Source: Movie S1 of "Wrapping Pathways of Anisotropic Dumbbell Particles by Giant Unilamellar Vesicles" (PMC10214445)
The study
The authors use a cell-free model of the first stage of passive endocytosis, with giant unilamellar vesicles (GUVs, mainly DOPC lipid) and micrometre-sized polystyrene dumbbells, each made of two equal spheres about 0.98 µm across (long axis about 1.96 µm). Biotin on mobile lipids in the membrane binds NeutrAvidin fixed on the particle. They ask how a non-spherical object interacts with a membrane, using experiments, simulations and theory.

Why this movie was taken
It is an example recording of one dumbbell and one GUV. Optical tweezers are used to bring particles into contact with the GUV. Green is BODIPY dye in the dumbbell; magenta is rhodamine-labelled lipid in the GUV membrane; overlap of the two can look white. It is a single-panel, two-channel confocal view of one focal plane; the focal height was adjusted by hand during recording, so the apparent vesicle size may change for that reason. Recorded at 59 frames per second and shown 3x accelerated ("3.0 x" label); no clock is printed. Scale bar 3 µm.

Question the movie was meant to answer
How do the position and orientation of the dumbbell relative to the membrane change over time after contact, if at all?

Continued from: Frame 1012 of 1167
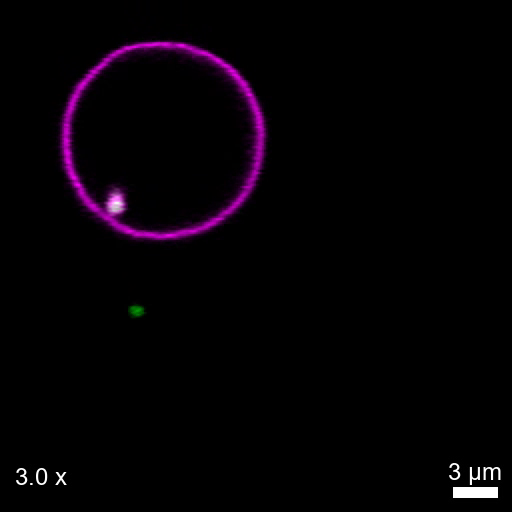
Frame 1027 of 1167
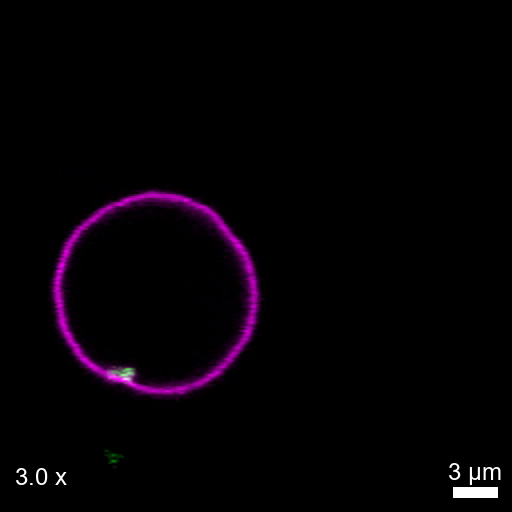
The dumbbell keeps rotating in its two-lobe coat. Its long axis falls from about 20–30° off the membrane normal to about 60–65°, holds there briefly, then tips in depth so that only one round, coated lobe shows. The signal fades to a patch and returns as a faint band on the contour, nearly parallel to the bilayer. While in focus, both lobes carry strong rhodamine-lipid, so these turns need no change in wrapping. They fit thermal rotation on a flexible neck.

The membrane bends slightly inward beneath the particle at the end, as a short neck could cause, but similar bends occur elsewhere on this floppy vesicle. GUV and dumbbell move about 11 µm together, probably by stage motion, since the free particle moves similarly. A detached, coated particle inside would also be carried along, so scission remains undecided.

The section stays near 13 µm while both particles dim. Near the equator, a small focus shift barely changes the diameter, so the weaker coat signal in the final band is not by itself evidence of unwrapping.

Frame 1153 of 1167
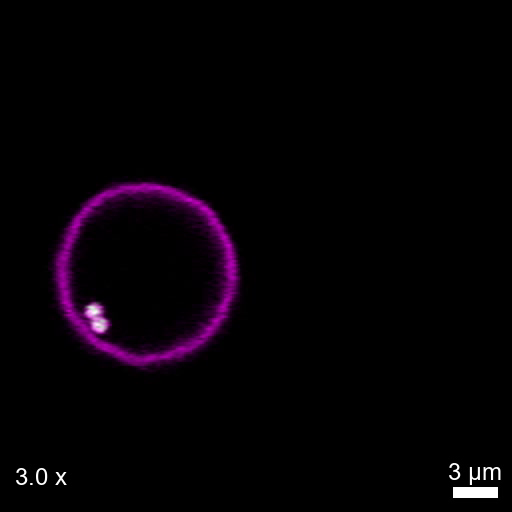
The dumbbell keeps both lobes wrapped and now spends most of its time lying nearly along the membrane, so engulfment appears to be a lasting state. Its blurred band resolves into two lobes rimmed with rhodamine-lipid of equal strength, and for about 60 frames the long axis stays roughly 65–90° from the local normal. The section is sharp and near 13 µm, so the angle can be read well here. A short neck near one side of the coat, or the curved wall beside it, could favour this posture. It is a tendency, not a lock: the particle later tips in depth to a single coated lobe, returns nearly parallel, swings through the normal, and ends near 70°. Recovery of both rims after each dimming supports tilting rather than unwrapping.

The particle also shifts about 20–25° around the vesicle, mostly early, then hovers there. The fluid bilayer could let a neck's base diffuse, but GUV rotation could do the same. As the section narrows from about 13 to 11 µm, the lobes return to bright focus, so the dumbbell now lies off the equator.

Its centre stays 0.5–1.6 µm inside the contour throughout, which suggests a thin, flexible tether, but none is resolved and scission remains unproven. The blunt bend elsewhere in the GUV suggests spare membrane remains.

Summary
NeutrAvidin on the dumbbell captures mobile biotin-lipids, and the adhesion energy gained probably pays for bending membrane around it. No cytoskeleton, coat proteins or ATP are present, though a tweezer push cannot be excluded.

No clock is printed. The seconds below assume every recorded frame was kept at 59 per second; if 59 per second is instead the accelerated playback rate, they are three times longer.

At frame 1 (0 s), the dumbbell meets a floppy GUV tip first and unwrapped. From about frame 97 (1.6 s) one lobe is seated. Rhodamine-lipid over it rises from about 0.7 times the contour's brightness (frames 107–163) to 1.3 (285–325) and about 2 (571–605), while the other lobe stays bare: slow wrapping to the waist, with rocking. Focus is lost near frame 280. From about frame 651 (11.0 s) the membrane extends past the waist as a sheath open at its outer end. The opening still joins the GUV membrane at about frame 879 (14.9 s). From frame 881 both lobes are equally coated, and they remain so to the end, close to the bilayer. Final scission is not resolved.

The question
Both change, and the movie shows how in outline. Position: the dumbbell goes from outside (frame 1), to one lobe wrapped (285–649), to a deep open pocket (651–879), to both lobes coated with its centre about 1 µm inside the contour (881–1167). Meanwhile it travels along the vesicle, from the equator over the cap and back toward the equator on another side, by sliding or GUV rotation. Orientation: it starts tip first, leans about 40° from the normal (113–163), straightens to about 20° when one lobe is seated (285–325), tilts up to 70° at the waist (619–631), and after engulfment lies mostly 65–90° from the normal (1029–1085), still swinging. The second and last of the ranges near 20° and 65–90° come from sharp, near-equatorial sections and are the most reliable; off the equator the bilayer slopes through the plane, so in-plane angles understate tilt. Manual refocusing also makes entry look jumpy. One dumbbell cannot show whether starting angle determines the route.

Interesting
1. Wrapping lingers at the waist before the second lobe is taken in. The saddle-shaped waist may be an energy barrier (moderately likely). In the companion movie a dumbbell stays wrapped to the waist with its outer lobe bare to the end. Bond supply, tension or a tweezer push could also matter, and uneven ligand coating has been named as a cause of turning in dumbbells [PMC11025115]. Compare many trap-free dumbbells with different waist depths, ligand coverage and aspiration-controlled tensions.

2. The engulfed dumbbell keeps about 1 µm from the bilayer yet rotates widely. The open sheath seen joining the GUV until frame 879 makes a narrowed neck likely afterwards. Fully wrapped rods also stay near the membrane, and a narrow neck was inferred there without being resolved [PMC11025115]. Pull the particle inward with tweezers to look for a tether, and bleach its coat: recovery from the GUV would indicate a lipid-continuous neck.

3. A rhodamine-rich inclusion without BODIPY alternates between dot and short rod (about frames 381–627). It may be a lipid tubule storing excess area that could feed wrapping. I am fairly confident it is membrane, but unsure of its shape, origin or role. Fast volumetric imaging and aspiration could test whether it is connected and retracts as tension rises or wrapping proceeds.

